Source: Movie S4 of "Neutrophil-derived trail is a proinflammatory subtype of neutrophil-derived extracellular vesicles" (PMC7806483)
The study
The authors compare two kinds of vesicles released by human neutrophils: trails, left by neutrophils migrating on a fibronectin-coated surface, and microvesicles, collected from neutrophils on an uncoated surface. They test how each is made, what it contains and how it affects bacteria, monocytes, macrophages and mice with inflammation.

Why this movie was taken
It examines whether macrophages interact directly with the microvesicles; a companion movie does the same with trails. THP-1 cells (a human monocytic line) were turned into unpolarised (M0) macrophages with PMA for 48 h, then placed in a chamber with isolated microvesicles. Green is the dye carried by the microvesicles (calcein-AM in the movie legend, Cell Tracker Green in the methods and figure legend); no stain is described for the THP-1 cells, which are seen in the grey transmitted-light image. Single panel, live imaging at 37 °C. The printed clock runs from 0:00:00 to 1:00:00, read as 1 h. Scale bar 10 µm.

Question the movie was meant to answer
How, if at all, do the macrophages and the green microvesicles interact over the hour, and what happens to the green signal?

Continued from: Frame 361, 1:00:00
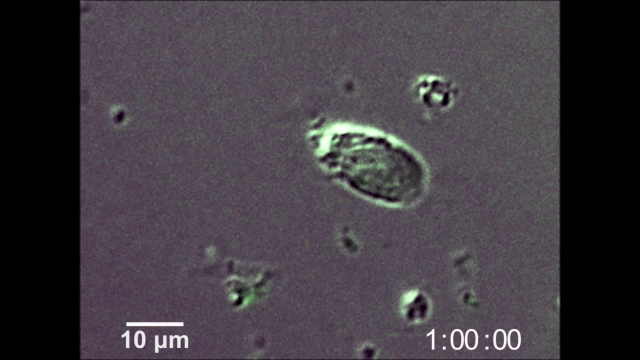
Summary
A PMA-differentiated macrophage samples its surroundings with actin-driven ruffles, and what those ruffles grip can be pulled in. Between 0:00 and 14:00 the cell polarised toward a substrate-attached microvesicle aggregate, turned away, then came back and probably first touched it. Meanwhile the untouched aggregate lost about three-quarters of its signal. From about 16:24 to 18:47 the withdrawing front hauled the aggregate about 7 µm, probably through receptors coupled to actin and myosin. The dye then became grainy and split into puncta (19:11–24:34). These moved inward, stayed with the cell through remodelling, and lay beside the probable nucleus by about 32:38, as expected for phagosomes. Dye-free, macropinosome-like vacuoles came and went near active ruffles. After about 36:25 ruffling faded, the front withdrew and the cell became compact, while dim dye shifted to the old rear. From 49:39 to 1:00:00 loose bodies and a clump over 30 µm wide swept past. Contact was possible, but nothing was visibly retained. A faint diffuse signal rose over the cell from about 53:03.

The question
The movie answers this partly. It clearly shows direct interaction: the macrophage touches one labelled aggregate and pulls it in (16:24–18:47). Internalisation is likely, because the dye breaks into puncta, moves rearward and stays with the cell (19:11–43:39), but without optical sections or a membrane marker a surface position is not excluded. Most of the fading precedes uptake: the aggregate falls to about a quarter of its signal by 14:00, and a second untouched aggregate halves at the same pace by 5:00. Capture brings no sudden loss. After capture the dye falls to about a quarter again by 49:26, no faster than an aggregate outside the cell (35:38–1:00:00), so bleaching suffices and digestion is not shown. The dye stays punctate while it can be followed. The late diffuse rise (53:03–1:00:00) could be released dye, but autofluorescence, free dye or out-of-focus light are not excluded. Individual microvesicles are not resolved, and this is one cell.

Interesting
Capture depended on a protruding front. The ruffling cell took one attached aggregate, while the compact cell kept none of the later material. This could mean satiation or lost polarity, or simply that loose targets were swept past, as another cluster was from the active front at 14:47–15:34. Confidence is low. Test by offering immobilised aggregates to fed and unfed cells with an actin reporter, and to unfed cells with Arp2/3 inhibited.

The macrophage dragged an anchored aggregate, implying that its receptor grip exceeded the aggregate's adhesion. The pulling is fairly certain, the mechanism a guess; in other macrophages phosphatidylserine and MerTK support uptake of neutrophil microvesicles [PMC5925578]. Test with traction-force imaging, phosphatidylserine masking by annexin V, and myosin II inhibition.

The cell stopped migrating, its contents moved toward the old rear, and a diffuse signal appeared, all after uptake. Uptake and phagosome leakage could explain this, but light damage with autofluorescence fits as well. Confidence is low. Test by tracking many cells with and without labelled microvesicles at matched light doses, using lysosome and membrane-damage markers.

